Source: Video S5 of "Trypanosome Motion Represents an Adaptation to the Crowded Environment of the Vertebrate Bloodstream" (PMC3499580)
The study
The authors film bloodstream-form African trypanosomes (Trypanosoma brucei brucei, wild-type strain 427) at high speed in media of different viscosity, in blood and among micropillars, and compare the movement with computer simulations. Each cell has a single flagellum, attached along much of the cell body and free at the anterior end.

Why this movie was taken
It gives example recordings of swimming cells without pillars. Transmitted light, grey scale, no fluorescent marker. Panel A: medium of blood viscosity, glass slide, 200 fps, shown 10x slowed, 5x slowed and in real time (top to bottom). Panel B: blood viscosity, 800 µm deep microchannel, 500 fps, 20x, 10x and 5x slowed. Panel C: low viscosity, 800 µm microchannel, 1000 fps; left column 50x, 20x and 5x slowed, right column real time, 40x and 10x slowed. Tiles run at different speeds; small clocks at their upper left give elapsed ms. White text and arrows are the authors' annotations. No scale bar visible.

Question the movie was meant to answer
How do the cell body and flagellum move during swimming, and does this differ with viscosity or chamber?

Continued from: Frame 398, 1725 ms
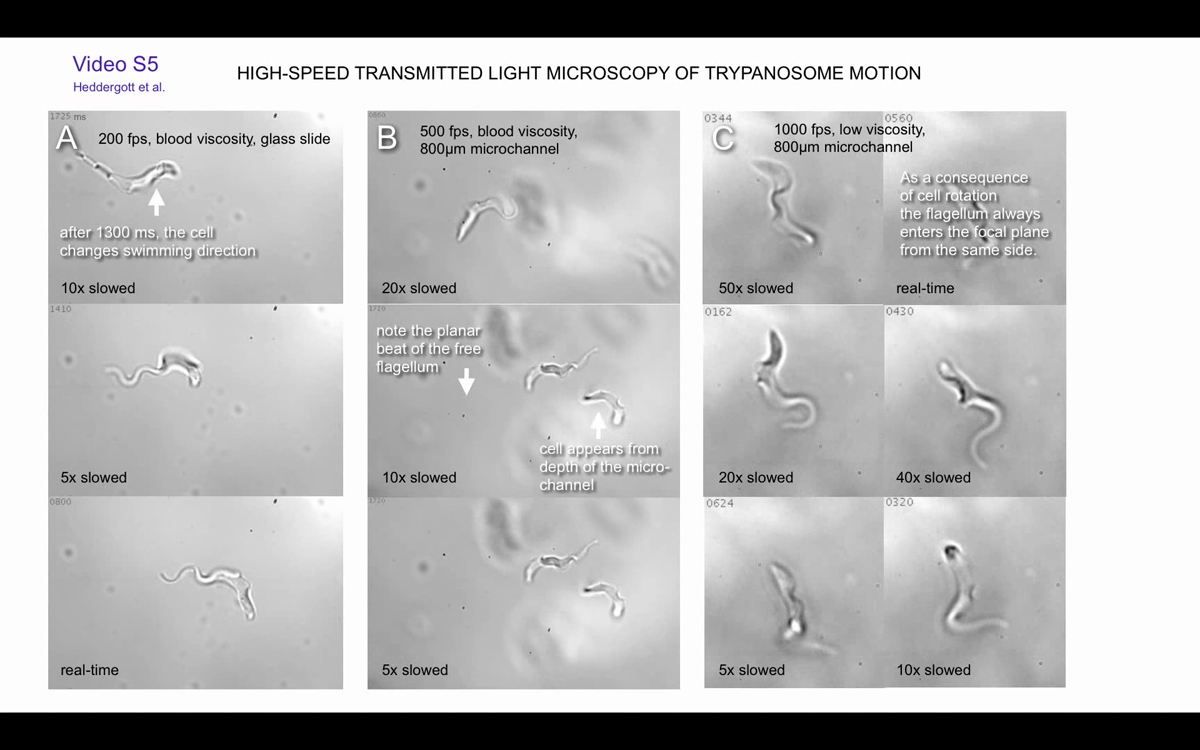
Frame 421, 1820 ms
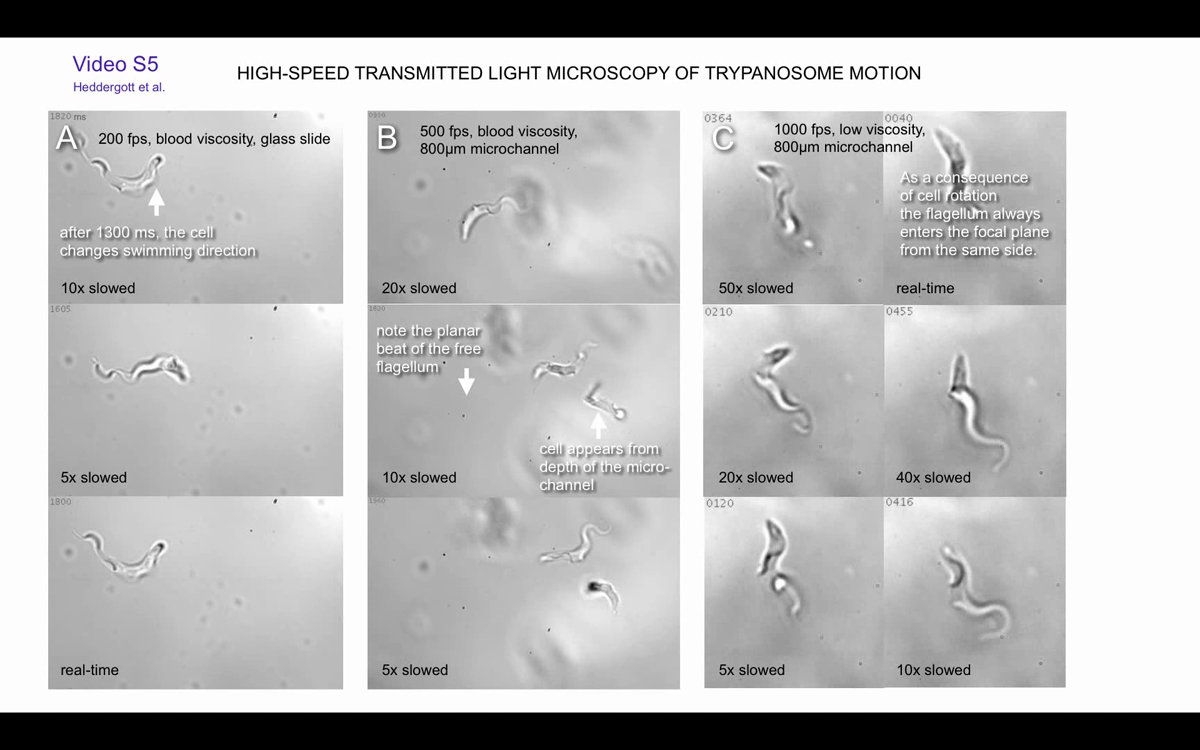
The low-viscosity cell (C) gives another whole-cell match, then departs from it. At 186 and about 452 ms the posterior stands upright, a sharp kink marks where it meets the thinner anterior, and the flagellum extends to the same side. This fits one turn in about 265 ms, though five beats could also restore the pose. By 200-210 ms, however, the posterior leans sideways, whereas at 450-464 ms it remains upright, so turning is probably uneven or combined with wobble. From 430 to 450 ms the tilted posterior swings upright as the tip sweeps across and prepares a new hook. Such a quick return suggests that the lean I noted at 430 ms was mainly beat-driven rocking.

At blood viscosity, A's straight flagellum and body become one shallow U by 1820 ms, the side view its curved body also gave near 330 and 1140 ms, again consistent with a slow roll about the long axis. B's second cell darkens first at its leading flagellar end, probably because that end has passed through the focal plane.

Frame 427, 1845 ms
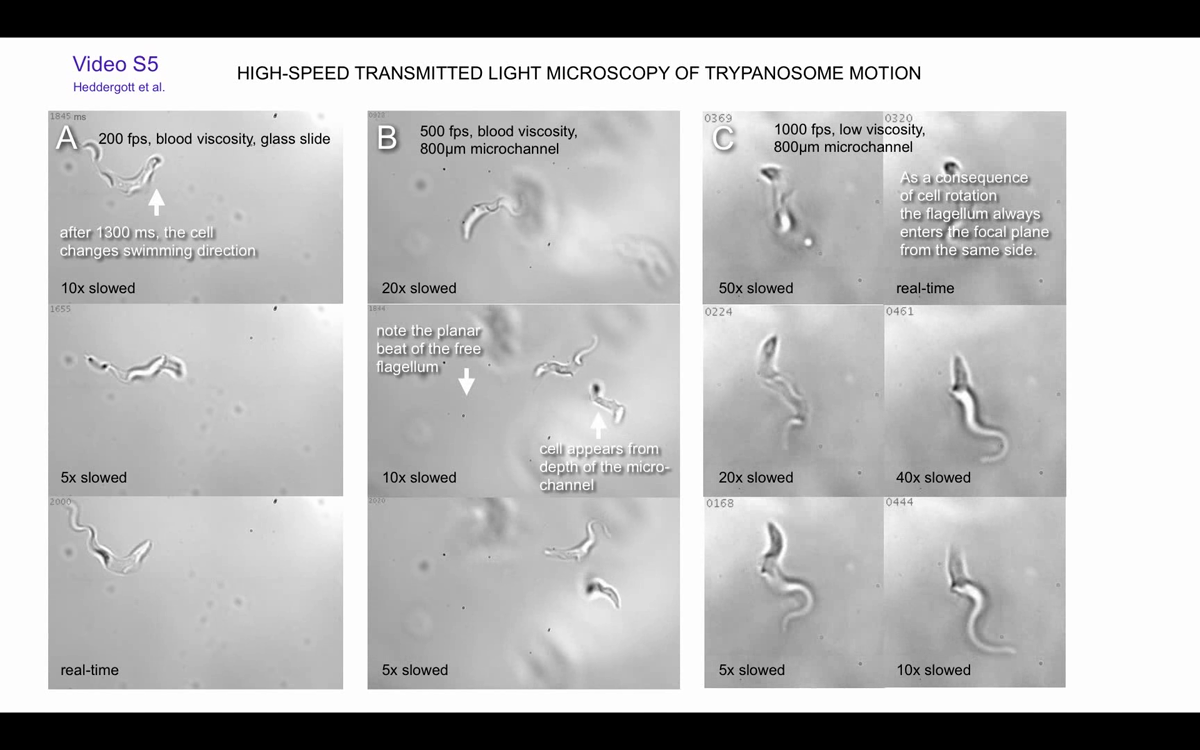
The low-viscosity cell (C) rocks its posterior quickly in opposite directions. The end leaning one way at 210 ms is almost upright by 220-224 ms, while the lean to the other side at 428 ms has gone by 444 ms. Both recover in well under one 50 ms beat, so the lean I used last time as evidence of uneven turning is probably mostly beat-driven rocking. The opposite leans could mean the cell has turned between them, or only that they fall at different beat phases. Meanwhile the flagellum extends at 136 ms, curls widely at 152 ms and carries that curve toward the body by 168 ms, again a tip-to-base wave bending ahead of the body.

At blood viscosity, A's flagellum goes from wavy at 1605 ms to short, beaded and partly defocused at 1640-1655 ms, as a rolling planar beat would when it turns edge-on. By 1950-2000 ms its wavy flagellum leads with the body bent behind, the view it showed at 415-500 ms; measured at that same pose, its path has turned by only about 25 degrees, mostly after the fold near 1300 ms. B's second cell darkens at its leading end, passing out of focus there first.

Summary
Each trypanosome swims by bending one flagellum whose attached part bends the flexible body. At low viscosity (C), bends start at the free tip and travel bodyward within about 25 ms (156 to 180-190 ms; 407 to 430 ms), repeating about every 52 ms. The flagellum passes repeatedly out of focus, so its motion is three-dimensional. The posterior rocks within a single beat, while whole-cell poses recur about every 262 ms (316 and 576 ms; 344 and 602 ms), probably one turn per five beats. In 0.7 s the cell advances about half its length.

At blood viscosity, A's cell swims flagellum first, beating about every 58 ms. Its flagellum turns from wavy to straight and beaded, and its body then into a U, at about 250-375, 1065-1165 and 1660-1860 ms, with the body arched the other way in between. Poses recur about every 0.75 s, probably one turn per 13 beats. Between 1190 and 1310 ms a large fold passes from flagellum to body, and the net heading changes by about 25 degrees. In B, one cell advances while its planar beat rolls in and out of view; a second rises from depth flagellum first, crosses the focal plane and leaves it end-on.

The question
The movie answers this largely. It shows tip-to-base waves, bodies bending with them, and flagellum-first swimming (C at 142-163 and 407-430 ms; A at 70-2000 ms). Rotation is well supported but not directly seen. In C, poses match better five beats apart than four or six, so beat phase alone does not explain the match, although same-side re-entry also occurs within one beat (646-692 ms). In A, the beat plane and the body's curve turn over together.

The clearest difference is in turning and progress: beat rates are similar (about 19 and 17 per second), but C turns about 3.8 times per second and A about 1.3. In projection, A advances about 6% of its length per beat and C about 4%. In a published model, rotation likewise slows as viscosity rises, and measured T. brucei beat at 20.5 Hz and rotate at 2.7 Hz on average (PMC12136433). With one cell measured per condition and different chambers, I cannot separate viscosity from chamber or individual variation.

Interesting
1. C needs about five beats per turn and A about thirteen, at nearly the same beat rate. Greater drag may damp the twisting of the body more than it slows dynein. Confidence: moderate for the difference, low for its cause. Test: count beats per turn in many cells across graded viscosities in one chamber type.

2. A's U-shaped poses come round once per turn and look like steering, yet its net heading shifts mainly with the extra-deep fold near 1300 ms. A single exaggerated bend, rather than rolling, may set a new course. Confidence: low, with one event in one cell. Test: 3D high-speed or holographic tracking of roll angle and heading through many turns.

3. C's posterior tips and recovers in under one beat, on top of the slower pose cycle. The body may counter-move against each wave, so not every tilt marks rotation. Confidence: moderate. Test: attach a bead or label to the body surface to measure roll and rocking separately, then compare with cells whose flagellar attachment is reduced.

